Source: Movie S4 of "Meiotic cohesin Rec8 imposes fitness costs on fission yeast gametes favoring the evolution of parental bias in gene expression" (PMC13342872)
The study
The authors film mating in Schizosaccharomyces pombe, where P- and M-type gametes fuse into a zygote that undergoes meiosis and forms spores in an ascus. They ask when each partner makes the meiotic cohesin Rec8 and what this does for zygotes and gametes.

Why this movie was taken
It tests the timing and source of Rec8. All parents lack the native rec8 gene; Rec8-sfGFP (green) is expressed from another promoter. Row A: pmam1 (M-gamete-specific), carried by the h- parent and crossed to h+ rec8Δ. Row B: ppak2 (mating-induced), homothallic h90. Row C: pmei3 (zygotic), h90. Columns: brightfield (gray), Rec8-sfGFP, mTagBFP2 (blue/cyan). mTagBFP2 is driven by a P-cell promoter (pmap3) in A and B and an M-gamete promoter (pmam1) in C; it identifies mating type, and its mixing between partners marks fusion. Faint green dots and strings are described elsewhere in the paper as background, probably mitochondria. Yellow dashed lines mark a pair of interest (P, M); white arrowheads are the authors' marks for spores. Clock in hr:min from movie start, 00:00 to 14:00. Scale bars 2 µm.

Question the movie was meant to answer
For each promoter, when and in which cells does Rec8-sfGFP appear relative to fusion, and what does sporulation look like in each zygote?

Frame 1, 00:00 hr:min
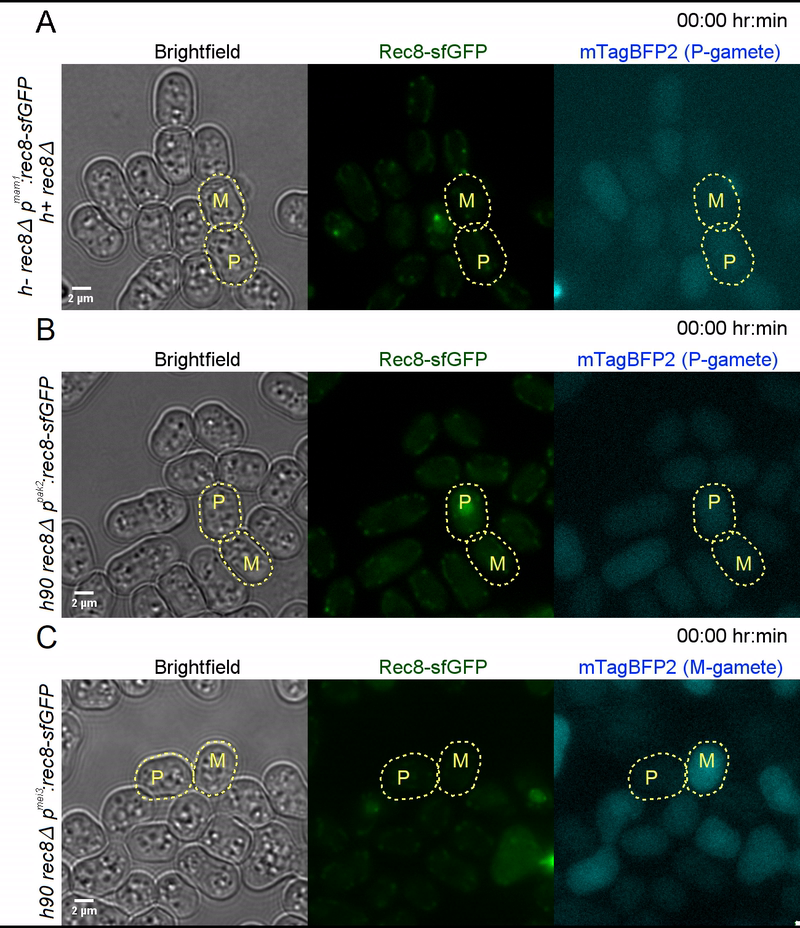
Starved fission yeast cells leave the mitotic cycle and differentiate into P and M gametes, which signal to each other with pheromones, grow together and fuse. In the zygote, factors from both partners combine to switch on mei3, and Mei3 inhibits the Pat1 kinase to release meiosis. Rec8 then serves as the meiotic cohesin kleisin, holding sister chromatids together so that chromosomes recombine and segregate properly before being packed into spores. With native rec8 deleted, each row supplies Rec8 on a different schedule: from the M parent only, from mating-induced gametes, or only after fusion. The experiment asks whether source and timing matter.

All three marked pairs are still separate, stubby gametes with a boundary between them, and no cytoplasm has mixed. In C, mTagBFP2 fills M and not P; in A and B the P-cell reporter is weaker but already higher in the P partner, while each M partner looks like an unmated M cell. Rec8-sfGFP is already concentrated in one area of the ppak2 P gamete, probably its nucleus, while its M partner shows little, so this promoter is active before fusion. The pmam1 and pmei3 pairs show no clear Rec8; the scattered dots are background. A brighter neighbour beside the pmam1 pair, low in P reporter, may be an M cell further along in mating.

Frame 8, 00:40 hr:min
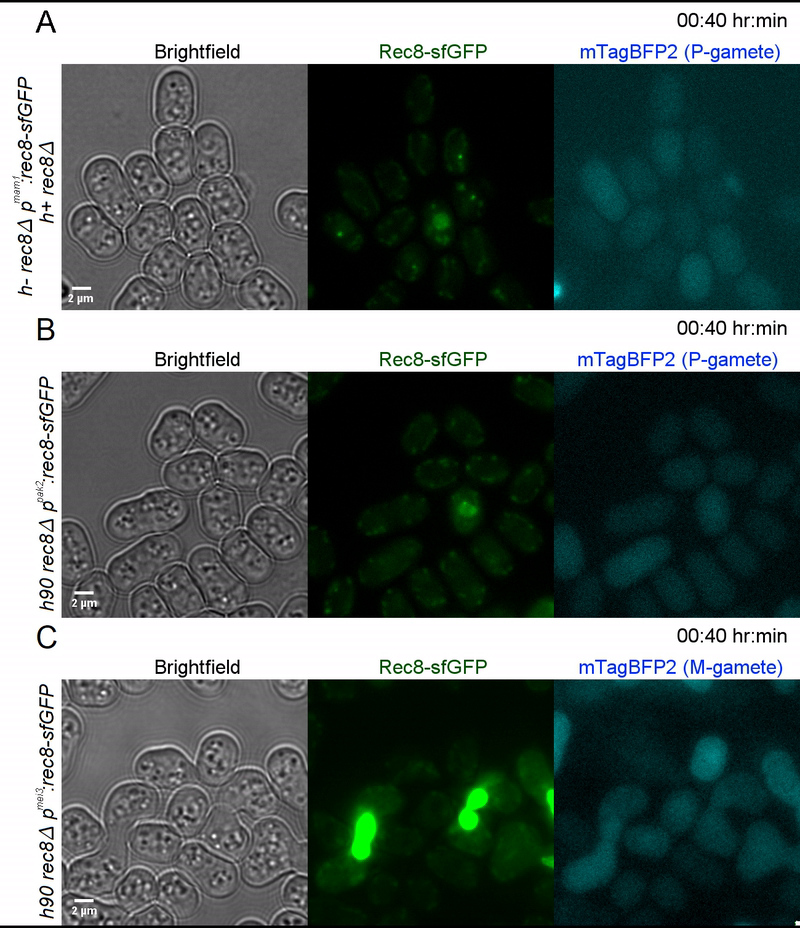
Zygotes carrying pmei3 show what post-fusion Rec8 production looks like, though not yet in the marked pair. In one neighbouring mating, mTagBFP2 fills a single partner at 00:00 and is even across both by 00:10, so fusion falls between them; Rec8-sfGFP is in both nuclei by 00:20, and they touch by 00:40. In another, the reporter is in both halves from the start, and one nucleus already holds Rec8 at 00:00. That nucleus lies in the half with less M reporter, so it is probably P's. The partner nucleus fills by 00:20 and the two merge by 00:40, as expected for karyogamy. Rec8 thus follows cytoplasmic mixing within 10 to 20 minutes, and the P nucleus can lead. The marked pmei3 pair stays unfused, with mTagBFP2 confined to M, and makes no clear Rec8, which fits a zygotic switch.

The ppak2 P gamete keeps Rec8 in a nucleus-like patch, and its P reporter is still confined to it, so this Rec8 precedes fusion. Beside the marked pmam1 pair, the unmarked neighbour's Rec8 has become more nuclear while its P reporter remains low, supporting an M identity; the marked M still shows mainly background dots.

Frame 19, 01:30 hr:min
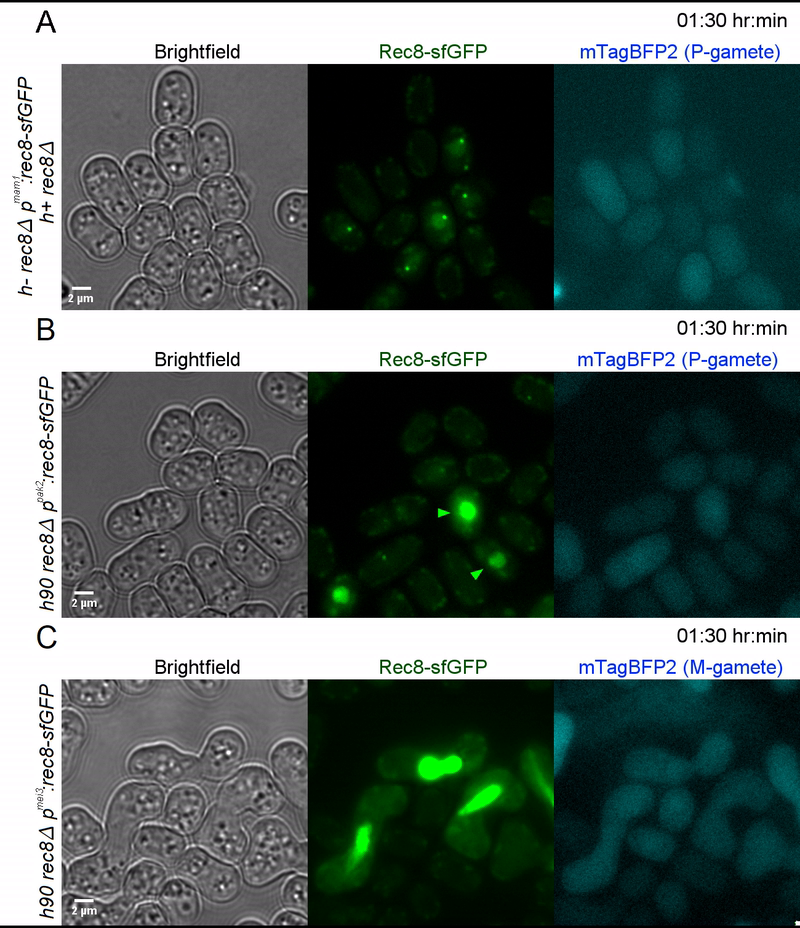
Fusion flips the pmei3 switch in the marked pair. By 00:50 mTagBFP2 has spread from M into P, showing that their cytoplasms have joined. Only then does Rec8 appear, faintly in the P nucleus at 01:00, then brighter there with a weaker M nucleus at 01:10. By 01:30 both nuclei are intensely labelled and touching, as karyogamy begins. As in the neighbouring zygote, the P nucleus leads, probably because M-derived Mi is drawn to the nucleus that holds its partner Pi; Mi's nuclear accumulation depends on Pi in other work (PMC7815208). In the two older zygotes the merged nuclei have stretched into streaks that change shape, consistent with horsetail movement, which helps homologues pair.

With ppak2, Rec8 intensifies in the P nucleus by 01:00 and is clear in the M nucleus by 01:30. The P reporter remains low in M, so both gametes load Rec8 before fusion. One neighbouring cell is still finishing a mitotic cycle, with a septum splitting it in two by 01:20.

With pmam1, several cells with little P reporter gain weak, patchy Rec8, probably M gametes starting expression; no fusion is evident.

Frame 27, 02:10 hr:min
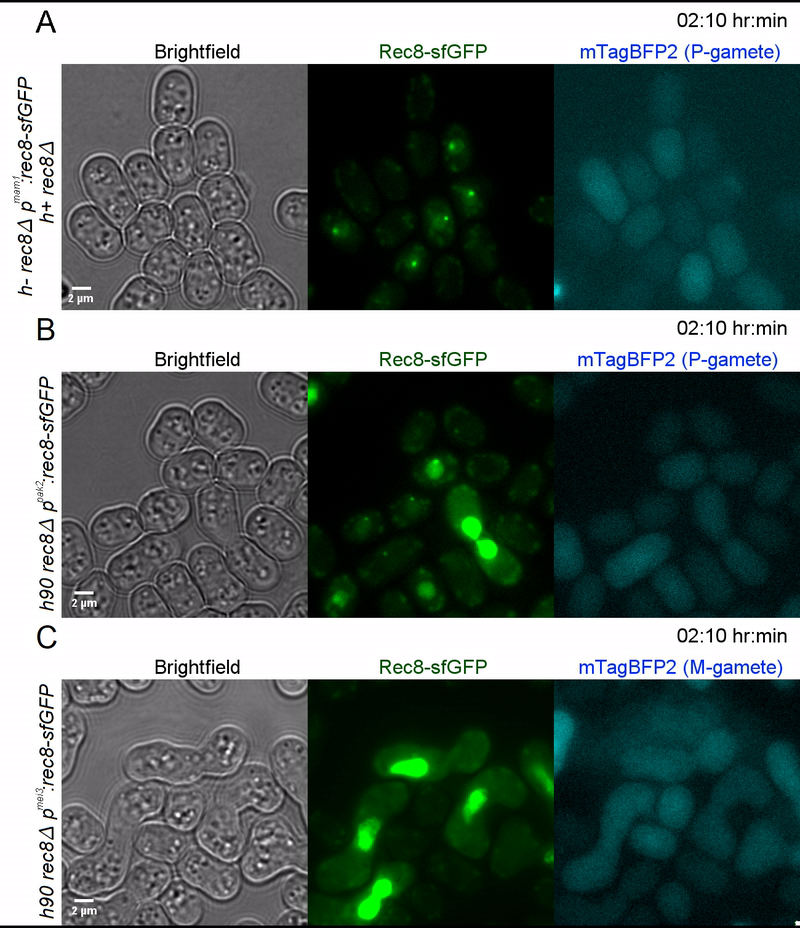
The ppak2 gametes now fuse and move into karyogamy with Rec8 already loaded. At 01:50 P-reporter mTagBFP2 drops in P and rises in M, so the cytoplasms have joined. The M nucleus had already brightened steeply by 01:40, while the reporter was still confined to P, so M made its own Rec8; import from P could add to it only afterwards, and both nuclei are then too bright to compare. By 02:00 the nuclei taper toward each other, and by 02:10 their tips touch, as expected if microtubules pull them together by their spindle pole bodies. Several nearby cells also gain nuclear Rec8.

The marked pmei3 nuclei merge by about 01:40. The zygote nucleus then shifts into the P half and changes from teardrop to oval to wedge, probably starting horsetail movement. Older zygotes still bend and shorten their Rec8 streaks, while a newer zygote lights up two nuclei that approach each other.

With pmam1, the marked M gamete, arrowed at 01:50, gains a weak Rec8 patch by 02:10 while its P reporter stays low, with no sign of fusion. This promoter therefore also acts before fusion, but its Rec8 signal is far weaker.

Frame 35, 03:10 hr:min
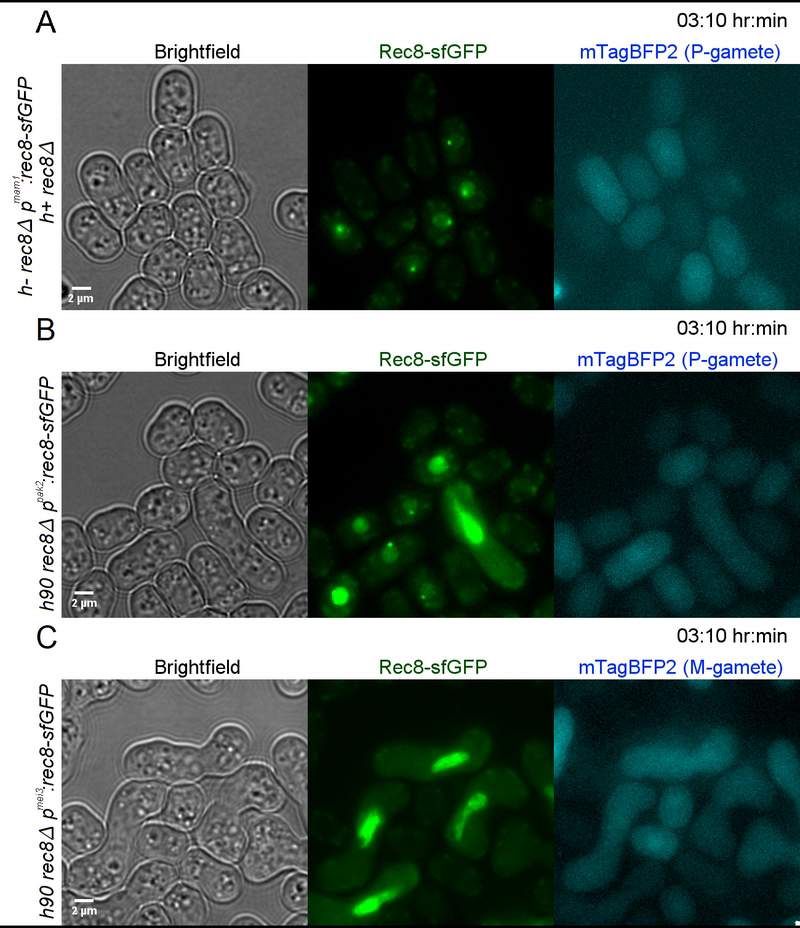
The ppak2 zygote completes karyogamy and begins horsetail movement, so having Rec8 before fusion blocks neither step. Its touching nuclei become one Rec8-filled body by 02:30. That nucleus stretches toward one end by 02:40, lies toward the opposite end by 03:00 and has turned back by 03:10. Such reversals fit dynein on astral microtubules hauling the nucleus by its spindle pole body. The mating neck has widened as the zygote remodels its wall into a smoother rod. Several unfused neighbours continue accumulating nuclear Rec8.

The marked pmei3 nucleus shuttles too, entering the neck and M side by 02:30, returning to P by 02:40 and moving out again by 03:10, which strengthens the earlier horsetail reading. Its Rec8 has changed from a solid mass to a streaky texture, probably cohesin along aligned chromosomes. The newest pmei3 zygote merges its nuclei by 02:20, then elongates them.

The pmam1 pair remains unfused, with P reporter confined to P. Nuclear Rec8 in the marked M gamete keeps climbing through 03:10, so this promoter goes on building a pool before fusion, though it stays well below the ppak2 level.

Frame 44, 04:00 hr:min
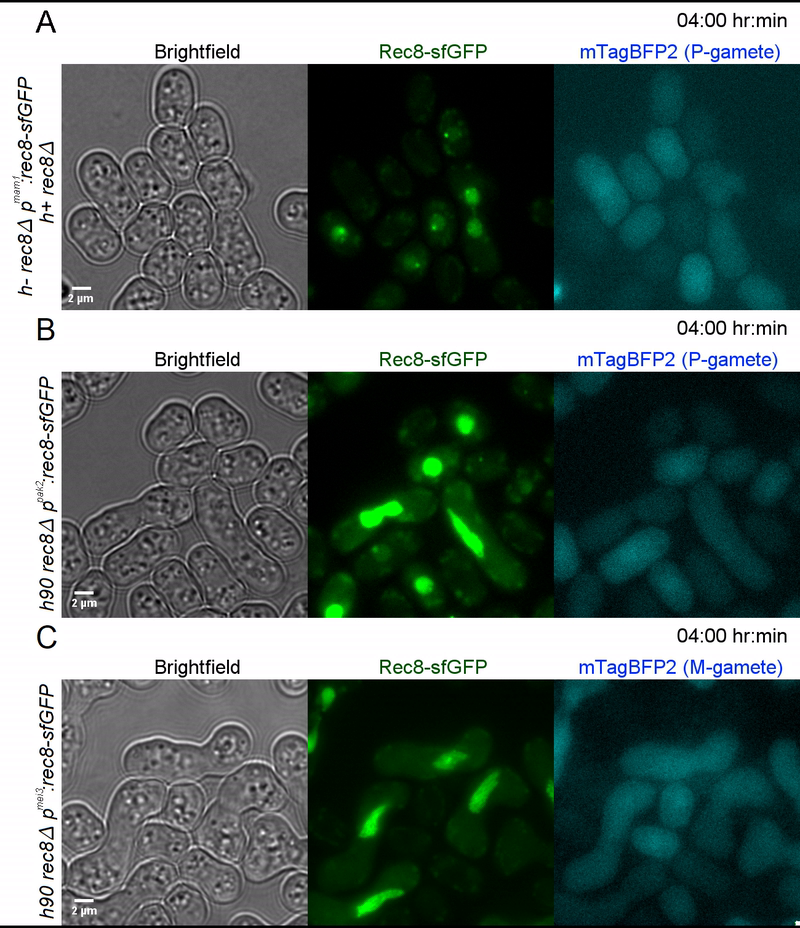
The pmam1 pair now fuses, and Rec8 made by the M gamete reaches the P nucleus. At 03:30 the P reporter steps up in M and dims in P, so the cytoplasms have joined. M already held a nuclear Rec8 patch. A second patch appears on the P side by 03:50, and at 04:00 the two lie close across the mating neck, as karyogamy approaches. P's genome carries no rec8 gene, so its nucleus must be importing Rec8 made from M-derived protein or mRNA. The shared pool remains far smaller than with ppak2.

In ppak2, a neighbouring pair loads both nuclei before joining. The partners are the sister cells born from the earlier septation, which fits mating-type switching, known to occur every other division in h90 strains (PMC13534971). Their nuclei touch by 03:50 and form a dumbbell by 04:00, repeating the first pair's sequence, while other unfused cells brighten. The older ppak2 and pmei3 zygotes continue horsetail movement; one pmei3 nucleus bends into the rounded half at 03:20 and retracts by 03:30. Another pmei3 pair at the edge lights up two nuclei as M reporter spreads, again fitting post-fusion expression.

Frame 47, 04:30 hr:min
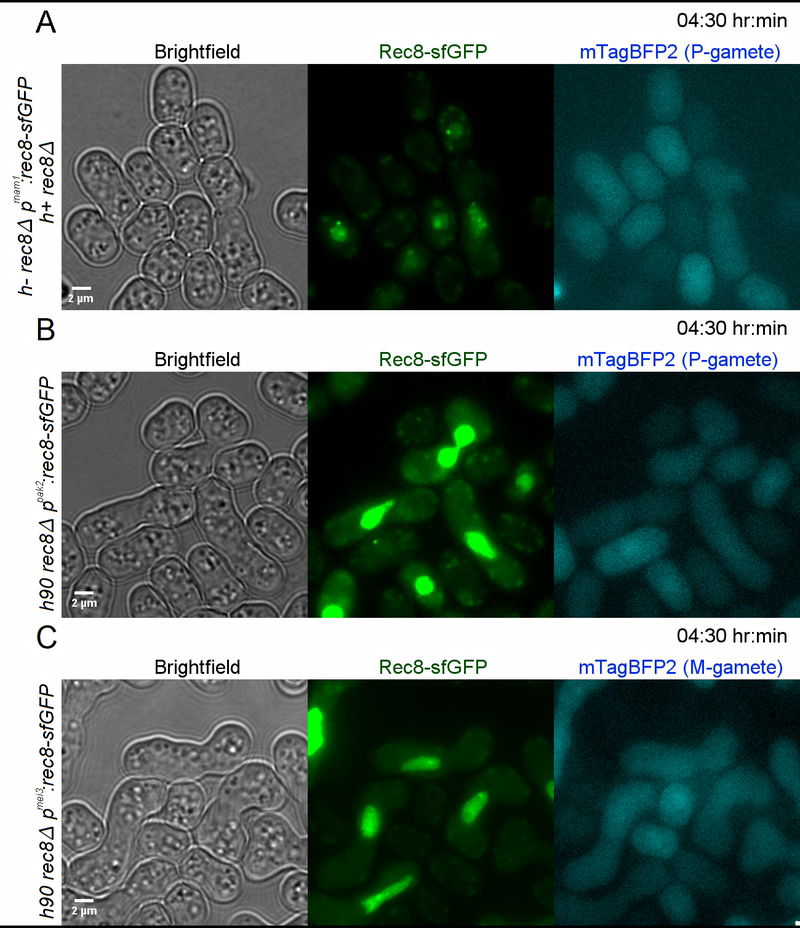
The pmam1 zygote now completes karyogamy, so its one nucleus carries both genomes with Rec8 that came only from M. The two Rec8 patches touch at the mating neck by 04:10 and have become one body by 04:20. By 04:30 that nucleus is stretched and streaky, perhaps entering horsetail movement. Its Rec8 stays weak and grows more diffuse. Karyogamy doesn't test whether this is enough, since nuclei fuse without Rec8 in other work; chromosome segregation and spores will.

A third ppak2 pair fuses with both nuclei preloaded. P's reporter dims as M's rises, the nuclei taper toward each other by 04:20, and they touch by 04:30. The second pair's dumbbell resolves into one nucleus, which draws out a tapered tip, probably led by its spindle pole body.

The edge pmei3 pair brightens steeply, touches by 04:10 and is merging by 04:30, again following its fusion. Older zygotes keep shuttling their nuclei, so they remain in meiotic prophase.

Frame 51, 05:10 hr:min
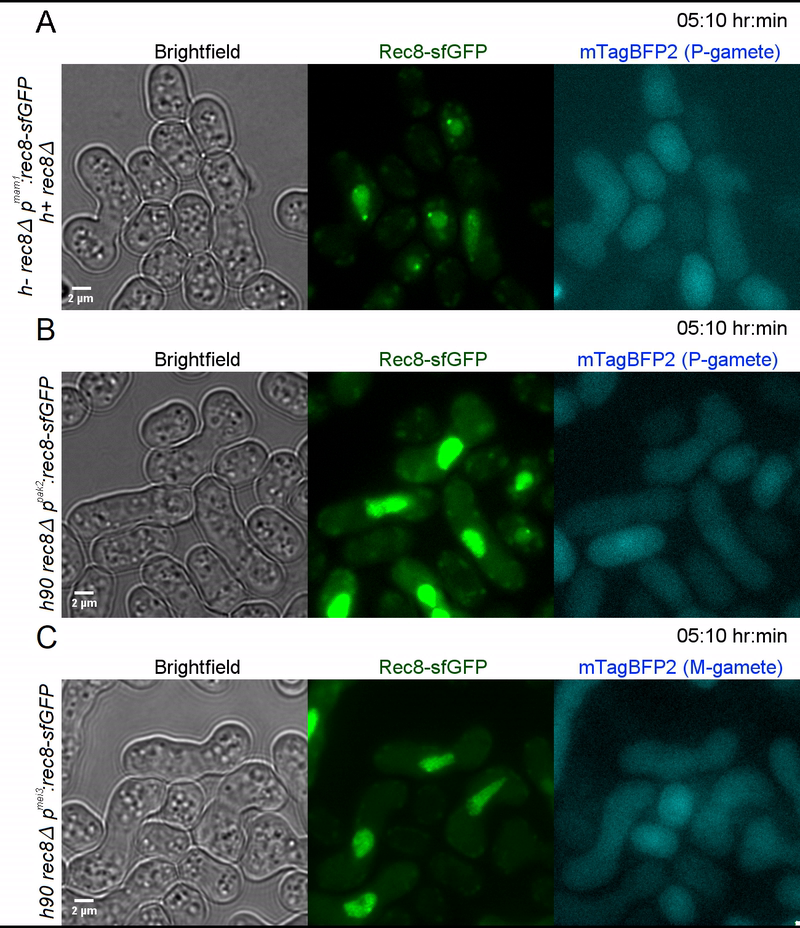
A second pmam1 pair repeats the first pair's sequence, so transfer of M-made Rec8 into a P nucleus is reproducible. The P reporter has already mixed between the partners at 04:30, when Rec8 still sits in the M nucleus; Rec8 first shows clearly on the P side by 04:50. The two signals form a drawn-out body by 05:00 and one compact nucleus by 05:10. Nuclear import and karyogamy thus follow the sharing of cytoplasm within about half an hour. The marked pmam1 zygote keeps a dim, elongated Rec8 nucleus.

In ppak2, the third pair's touching nuclei merge and round into one body. A fourth pair brings two bright nuclei together by 05:10 as P's reporter dims, presumably diluted by fusion. The second pair's nucleus moves between the halves and becomes ragged and streaky, probably horsetail movement on elongated chromosomes.

The pmei3 nuclei still shuttle and reshape. Each remains one Rec8-filled body, so no meiotic division is visible yet.

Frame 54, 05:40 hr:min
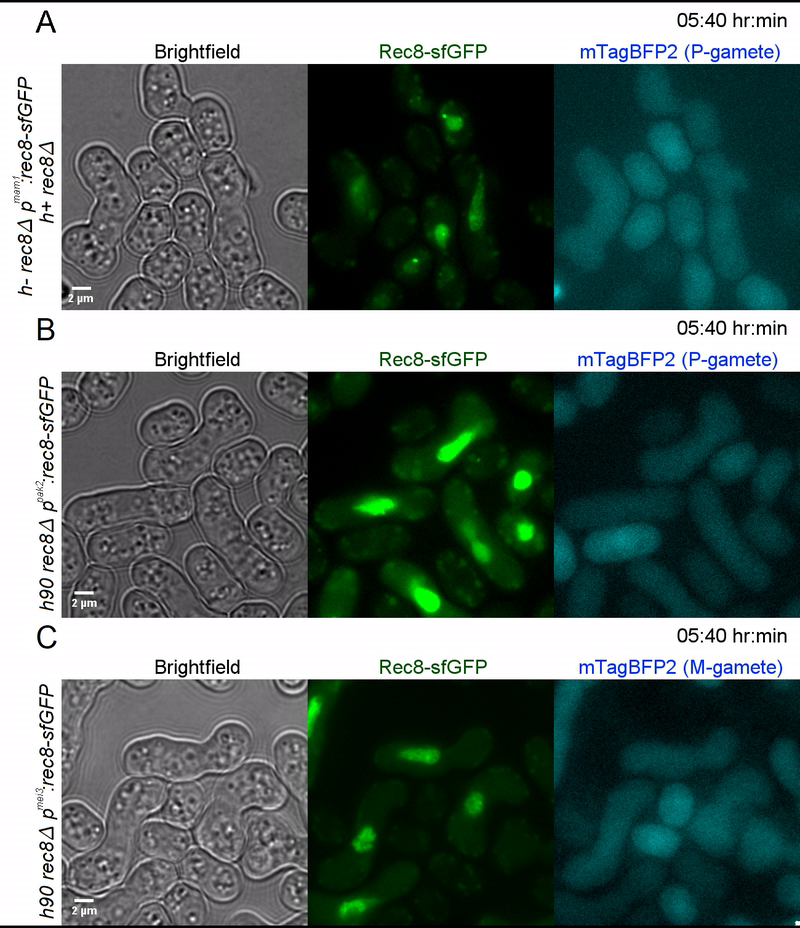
Two more pmam1 pairs fuse by 05:30: each P partner's reporter dims as it appears in the Rec8-bearing M neighbour. Rec8 is still concentrated in the M nuclei, but by 05:40 the lower pair's P half shows a weak patch just across the neck, so transfer to P has begun there. The second pmam1 zygote draws its compact nucleus into a streak by 05:20, then the signal turns diffuse, while the marked zygote's nucleus becomes long and tapered, as in horsetail movement. That does not test M-derived Rec8, because horsetail movement also occurs in rec8 mutants (PMC4830870).

In the marked, now rod-shaped ppak2 zygote, the compact Rec8 body shrinks and a dim haze spreads beyond it by 05:40. Rec8 may be leaving chromosomes as meiosis I approaches, but a turn of the nucleus or a focus change could look similar. The third ppak2 pair extends its nucleus through the neck, and the fourth merges its touching nuclei by 05:30. Two adjacent cells, both with strong nuclear Rec8 by 05:20, fuse at 05:30, when P's reporter drops and M's rises.

The pmei3 nuclei keep compacting and stretching, still undivided.

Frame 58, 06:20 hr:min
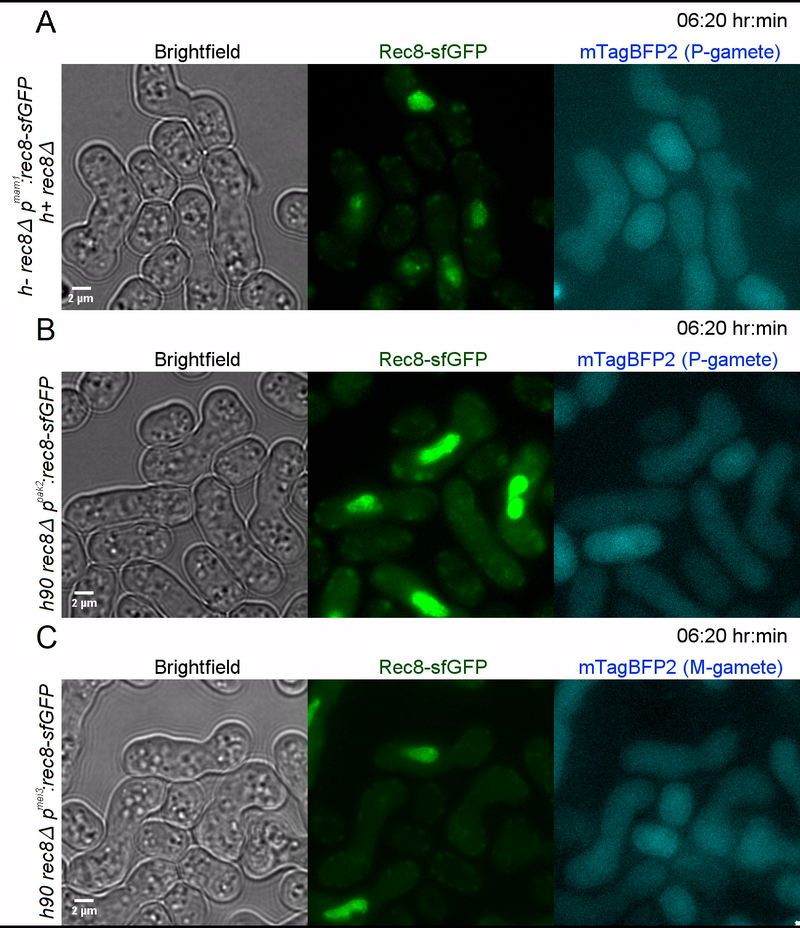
Rec8 now leaves the nucleus in the most advanced zygotes, probably as they enter meiosis I. The marked ppak2 zygote loses its remaining compact signal by 05:50, and only an even haze remains through 06:20, so a turn or focus change is now less likely. One pmei3 zygote swaps its bright nucleus for two dim hazes in opposite halves at 05:50; another stretches a fading nucleus at 06:00 and shows faint hazes at both ends at 06:10. Two separated hazes suggest daughter nuclei moving apart while they still hold some Rec8, though no chromosome marker confirms it. In other work, Rec8 falls within about 15 minutes of meiosis I to a single focus in each daughter nucleus, consistent with centromeres (PMC8061692); no such focus can be resolved here. Other ppak2 and pmei3 zygotes still reshape their labelled nuclei.

The two newly joined pmam1 pairs share Rec8 with P and complete karyogamy: the uppermost signal bridges the neck by 06:00 and becomes one body by 06:10, with the lower pair similar. The older two still stretch and compact dim nuclei.

The newest ppak2 zygote's preloaded nuclei taper, bridge by 06:00 and begin merging.

